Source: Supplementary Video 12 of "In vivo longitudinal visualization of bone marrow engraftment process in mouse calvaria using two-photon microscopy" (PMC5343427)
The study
The authors glue a cover glass window onto the skull (calvaria) of living mice and image the same bone marrow cavities repeatedly over 4 weeks after bone marrow transplantation. Wild-type C57BL/6 recipients were irradiated (two 4.8 Gy doses, 4 h apart) and 24 h later received 4 million whole marrow cells intravenously from DsRed-expressing donor mice.

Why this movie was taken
It is the day 1 post-transplant time-lapse, added to the volume stacks to look at dynamic behaviour in the cavity. The mouse is anaesthetised. Red: transplanted donor cells (DsRed). Green: FITC-dextran, injected intravenously before imaging to label the vasculature. Blue is assigned to the second-harmonic signal from bone collagen. Recipient cells carry no label. Single panel, single depth, two-photon; small field of view, about 258 µm across (512 pixels). 70 frames at 0.2 frames per second, so 5 s apart, about 350 s in all. No clock or scale bar is printed.

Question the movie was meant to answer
Over several minutes on day 1 after transplantation, how do the donor cells and the injected green dye behave within the marrow cavity?

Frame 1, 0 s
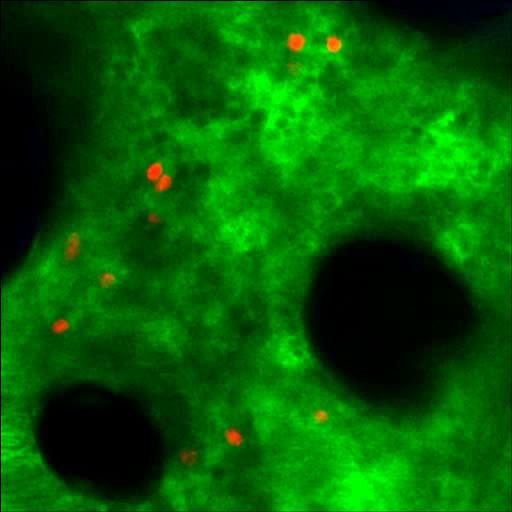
This is a living marrow cavity in the mouse skull, one day after transplantation and about two days after irradiation. Marrow is normally packed with blood-forming cells threaded by wide, thin-walled sinusoids, and transplanted cells arrive in the blood, stick to sinusoidal endothelium and cross into the tissue. Irradiation kills many resident cells and damages that endothelium: in other mice, marrow sinusoids dilate within 6 h and rupture by 24 h (PMC8825582). So the movie asks whether donor cells move or stay put over minutes, and whether the dextran stays inside vessels.

About a dozen DsRed donor cells are present, single apart from one touching pair, which could be recent daughters or simply neighbours. Most are round to oval and roughly 6–10 µm across, the size of haematopoietic cells; the one closest to the bone edge is drawn out to about 14 µm, or is two overlapping cells. The dimmer ones probably lie partly outside the focal plane. FITC-dextran outlines no clear vessel tree but fills most of the cavity unevenly, which suggests it has leaked through damaged sinusoids, although widened sinusoids could contribute. Small unstained holes within it are probably unlabelled recipient cells excluding the dye. The large dye-free areas are most likely bone, despite almost no collagen signal; at about 55–85 µm across they are large for single fat cells. Fine streaks at one margin may be flowing blood, but one frame cannot establish motion.

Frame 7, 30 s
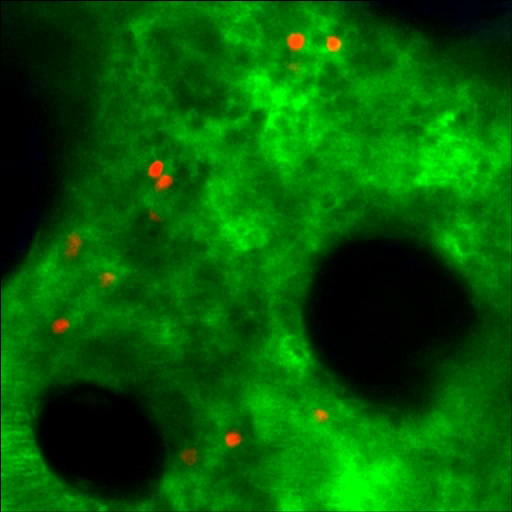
The donor cells are being held in place, not carried by blood: over 30 s each bright DsRed cell stays within about 1–1.5 µm of where it started, whereas a free cell in a flowing sinusoid would be gone between frames. Adhesion to endothelium or stroma, or lodging between marrow cells, could hold them; the frames cannot say which. Held does not mean inert. The isolated cell near the smaller dye-free area rounds up and shifts about 1 µm against the slight drift of its neighbours, probably cortical actin remodelling or the start of slow crawling. The touching pair also shifts, but so does the dim cell beside it, so local tissue movement could explain that.

The dextran keeps the same bright and dim patches, with no new front of spreading dye. Leakage, if it occurred, therefore mostly preceded the movie. Several unlabelled-cell holes sharpen while two dim donor cells fade, which a small focus shift could produce without any cells arriving or leaving.

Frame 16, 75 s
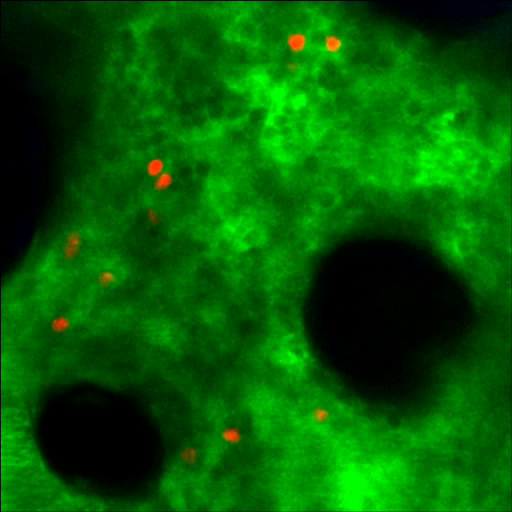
One donor cell is now the best candidate for active crawling. The isolated DsRed cell near the smaller dye-free area moves a further 1.5–2 µm over 45 s and flattens from round to oval, mostly after about 60 s, while its dim neighbour barely shifts. That is about 2 µm/min, slow but plausible for a leukocyte reshaping its actin cortex, though a tilt or roll within the tissue could look similar. The other donor cells stay within about 1 µm, and the touching pair remains in contact with only slight shape changes.

Many unlabelled-cell holes also persist in place, including one ringed by a thin rim of dextran. Flowing blood would replace such cells between frames, so this dye probably bathes stationary marrow cells in the interstitium, strengthening the leakage reading; stalled blood in damaged sinusoids remains possible. The dextran pattern is otherwise steady, with no sign of new leakage or clearance.

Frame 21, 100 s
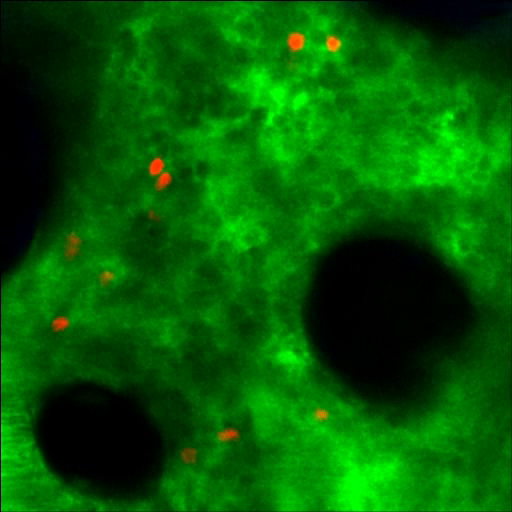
The isolated donor cell near the smaller dye-free area is still changing shape, which strengthens the case that it is actively motile. Its DsRed-filled body stretches from about 9 to 11 µm and narrows, its long axis tilts the other way, and its centre shifts about 1–1.5 µm, mostly in the last 5–10 s. The end facing the dye-free area advances further than the rear, as expected if actin pushes out a front before the rear retracts, though a roll in the tissue or a slight change of focus could contribute. Its dim neighbour stays put, so drift alone does not explain this.

The touching pair and the other bright donor cells remain anchored within about 1 µm. The dextran patches and dye-rimmed hole also persist, so no new leakage is visible. Fine streaks at the margin beside the smaller dye-free area form a new pattern in each frame, while equally bright dextran elsewhere, scanned the same way, shows no such pattern. Blood is therefore probably still flowing through a vessel there, its cells passing as dark and bright stripes.

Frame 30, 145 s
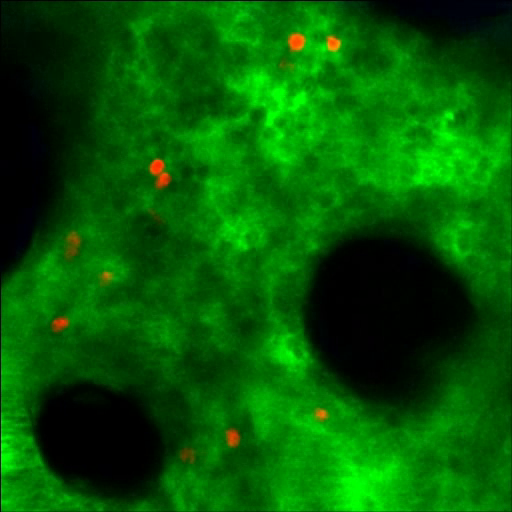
The isolated donor cell near the smaller dye-free area advances and then takes it all back. Its stretched DsRed body moves almost 2 µm farther toward that area, becoming lobed by 110 s. It then retraces about 4 µm in 30 s (roughly 8 µm/min), gathers into a compact shape by about 125–130 s, and elongates almost at right angles to its former axis, while neighbouring bright donor cells stay within about 1 µm. Actin-driven protrusion followed by myosin contraction fits this, perhaps as the cell probes its surroundings without holding a stable front. Rolling could contribute, but explains the lobed stage less well.

Two fainter donor cells also change. The one below the touching pair thins by about 120–125 s into a sliver roughly 10 µm long and 3 µm wide, as if stretching between marrow cells or tilting out of the plane. The one beneath the two bright, separate cells shifts about 3 µm while those cells do not, so it may be crawling too.

A DsRed streak about 10 µm long appears at 110 s beside the smooth, bright dextran patch farthest from the touching pair, and is gone by 115 s. It is probably a donor cell carried by blood, so some dye may still fill a perfused vessel there, alongside probable leakage elsewhere. The overall dextran pattern is steady.

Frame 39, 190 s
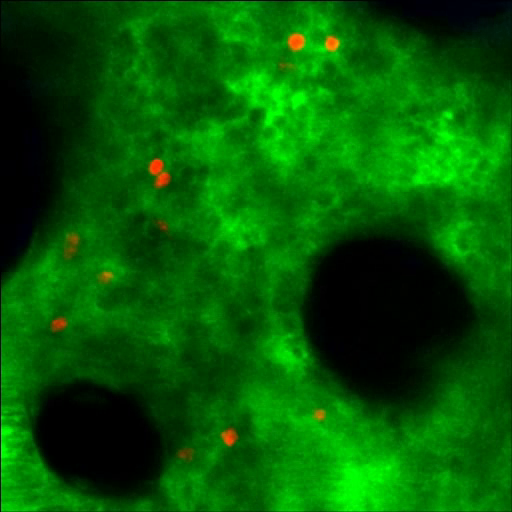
A second donor cell now appears to be crawling, and in a burst. Below the touching pair, the stretched DsRed sliver fades at about 165–170 s and a compact, brighter body forms past its far end. The signal shifts about 6 µm in 20 s through intermediate positions at 170, 175 and 180 s, along the sliver's own axis, while the pair stays put. Continuous displacement in the direction of stretch is what a cell squeezing its contents forward through a tight gap would show, and about 18 µm/min is fast but plausible for a leukocyte. The signal is dimmest just as it shifts, so a cell tilting through the focal plane, or a second cell entering it, remains possible. By 190 s the body sends a thin process farther away from the pair.

The isolated cell near the smaller dye-free area keeps remodelling its cortex, going from upright oval to a broader, angular body. Its centre shifts about 1.5 µm toward that area, but nearby cells drift about 0.5–1 µm the same way. It seems to be probing back and forth rather than migrating directionally.

The other bright donor cells remain held. The broad dextran pattern is unchanged, so there is still no visible new leakage or clearance.

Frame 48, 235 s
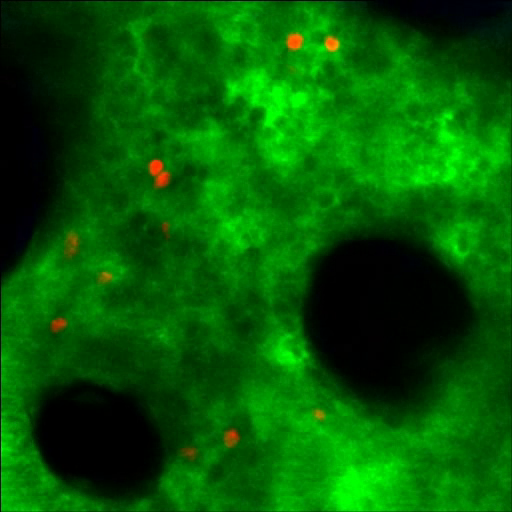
The faint donor cell below the touching pair slows after its burst but keeps a polarised shape. Its DsRed body moves only about 1.5–2 µm farther from the pair, nearly all by 220 s, while a thin process trails or leads from its far side and swings from slanted to upright. That process points the way the cell has been travelling, so it may be a front still searching between marrow cells, though a tilt in depth could produce it. The pair stays anchored.

The isolated cell near the smaller dye-free area shifts about 1 µm away from it, but its dim neighbour moves at least as far the same way, so local tissue movement can explain this step. Its change from angular to upright oval still suggests cortical remodelling. The faint cell beneath the two bright, separate cells dims and shifts back about 3–3.5 µm, reversing its earlier course.

Three DsRed objects, roughly cell-sized, each appear in one frame only: beside the smooth dextran patch at 215 s, beside the larger dye-free area at 220 s, and between that area and the two bright, separate cells at 225 s. Stationary cells do not come and go within 5 s, so these are probably donor cells or fragments carried by blood, and perfusion probably continues in several places. The dextran pattern holds, with no visible new leakage.

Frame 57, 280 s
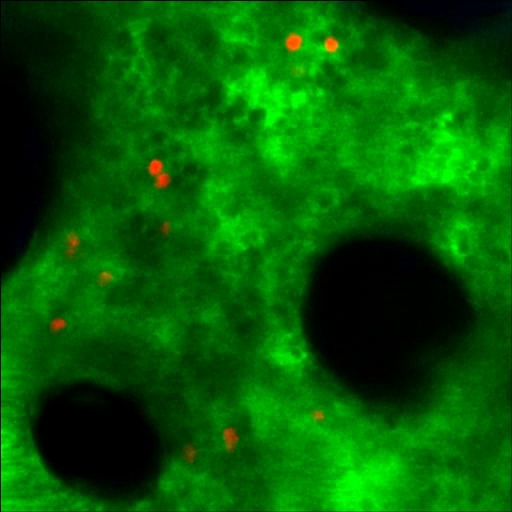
The isolated donor cell near the smaller dye-free area still looks motile. After 260 s it lengthens to roughly 12 µm, with a main body and a narrower lobe that persists to 280 s. This could be a new protrusion or a trailing rear. Its centre moves only about 1 µm, so it is reshaping rather than travelling. Its dim neighbour also becomes more upright, so depth may contribute.

The faint cell below the touching pair draws in its thin process by about 250 s and broadens, staying within about 1 µm of where its burst left it. It has stopped, at least for now. The faint cell beneath the two bright, separate cells brightens again about 3 µm farther along its return course, against a slight opposite drift of those cells. It dimmed in between, so one crawling cell and a change of cell in focus are both possible.

Some dye-excluding holes become clearer while a hollow in one bright dextran patch fills in. These changes build up gradually and locally, without a jump across the whole field. A slow change in depth or rearranging unlabelled cells would explain them. The pair stays anchored, and the dextran shows no spreading front or clearance.

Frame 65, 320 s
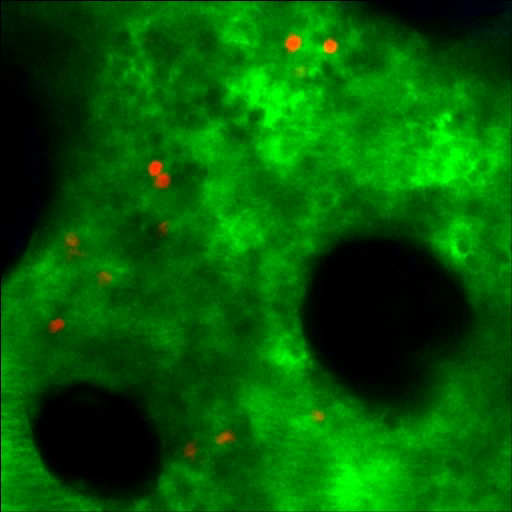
The isolated donor cell near the smaller dye-free area turns again, and its behaviour still fits active motility without a stable front. Its narrow lobe is withdrawn by about 290–295 s, leaving a compact body that then lengthens roughly at right angles to its former axis. From about 295 s its centre shifts about 2–2.5 µm toward the dye-free area, roughly 5–6 µm/min, while its dim neighbour moves about 1.5 µm in a different direction over the interval, so shared drift does not explain it. Actomyosin contraction probably withdrew the lobe before actin pushed out another side. The cell is dimmer than at the start, but so are most other donor cells, so bleaching of DsRed or a slow shared change in depth is as likely as this cell leaving the plane.

The dim donor cell closest to the bone edge becomes fainter and more irregular, which could be reshaping or a depth change. The touching pair and the two bright, separate cells stay within about 1 µm.

Another small DsRed object appears for one frame at 315 s within the smooth dextran patch, near where the streaks of 110 and 215 s appeared. Repeated brief passages there strengthen the case that this patch is a perfused vessel. Elsewhere the dextran patches persist without spreading or clearing, and the streaks beside the smaller dye-free area keep renewing, as expected of flowing blood.

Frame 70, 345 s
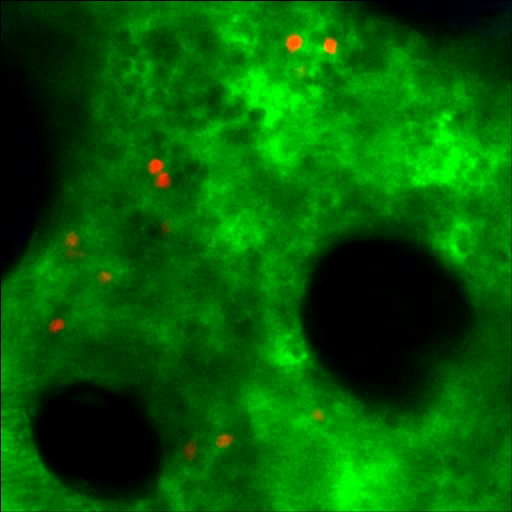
The isolated donor cell near the smaller dye-free area draws itself together again. Its DsRed body shortens from about 9–10 to 8 µm, losing its narrow end mostly by 335 s, and its centre shifts about 1.5 µm while its dim neighbour moves less than 1 µm. Cortical actomyosin contraction probably pulled the extension in. Across the movie this cell has repeatedly reshaped and moved back and forth, ending about 5 µm from its start, some 3–4 µm of it beyond the drift of most neighbours.

The faint cell below the touching pair dims almost in place, so it is not crawling in this plane. Most donor cells have lost roughly 15–45% of their DsRed signal since the start, unequally, so bleaching together with a slight change in depth explains the fading more simply than death. The cell closest to the bone edge keeps its fainter second part, perhaps a tail or an adjoining fragment.

The other bright donor cells remain held, and the dextran neither spreads nor clears. These minutes therefore show mostly retained donor cells in dye-filled marrow; they cannot establish whether those cells have engrafted.

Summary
One day after transplantation, the irradiated marrow holds about a dozen DsRed donor cells in tissue filled unevenly with dextran. From 0 to 345 s most bright donor cells stay within about 1–2 µm, including slow drift shared across the tissue, and the touching pair never separates. Adhesion or packing among marrow cells probably holds them.

The isolated cell near the smaller dye-free area is the clearest exception. It flattens by 75 s, pushes toward that area and becomes lobed at 110 s, retracts about 4 µm by 140 s, extends a narrower lobe by 280 s, advances again and rounds up by 345 s, as expected if actin protrusion and myosin contraction keep reshaping it. It ends about 5 µm from its start, some 3–4 µm beyond drift.

Dextran patches and many holes left by unlabelled cells persist, suggesting that leakage into the interstitium mostly preceded imaging. Streaks that renew in every frame beside the smaller dye-free area, and five DsRed objects each seen in only one frame, show that blood is probably still flowing through parts of this marrow.

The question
The movie answers this partly. Most donor cells stay put while at least one repeatedly changes shape: compare 0, 75, 110, 145, 280 and 345 s. A faint cell below the touching pair stretches into a sliver by about 125 s, shifts about 6 µm along its own axis between 165 and 185 s, then stops. Intermediate positions favour one crawling cell, but a single plane cannot prove it. Another faint cell, beneath the two bright, separate cells, shifts about 5 µm one way by 160 s and about 8 µm back by 260 s, with the same caveat.

The dextran keeps its pattern, with no spreading front or clearance. Stationary holes within it favour leaked dye around marrow cells. In this study's movie of normal marrow, dextran instead fills sharply bounded vessels. In other work, 70 kDa FITC-dextran stays within normal calvarial vessels but leaks through the cavity 12 days after irradiation (PMC4411515). Vessel walls are unlabelled here and imaging began after injection, so leakage itself was not seen. Retention for six minutes does not establish engraftment.

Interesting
1. One donor cell reshapes repeatedly while similarly bright neighbours stay nearly still. It may be a motile myeloid cell or lymphocyte carried in the whole-marrow graft, or a progenitor: human stem- and progenitor-enriched cells were still moving in mouse calvaria 16 h after transplantation (PMC4649139). I am fairly confident of the reshaping, but not of its identity. Fast volume imaging of sorted, labelled donor populations would test this.

2. DsRed objects 5–10 µm long appear for one frame each at 110, 215, 220, 225 and 315 s. Three of them lie in or beside the smooth dextran patch that lacks clear cell holes, so this patch may be a perfused sinusoid amid leaked dye, with donor cells or fragments still circulating a day after infusion. Confidence is moderate. Line scans and an endothelial label would test it.

3. The donor cell closest to the bone edge changes from one elongated body to two lobes by 190 s, then to a rounder body with a fainter second part by 345 s. It could be trailing a tail, fragmenting, or overlapping another cell. Confidence is low because depth may change slowly. Volume imaging with membrane and apoptosis markers would separate these possibilities.

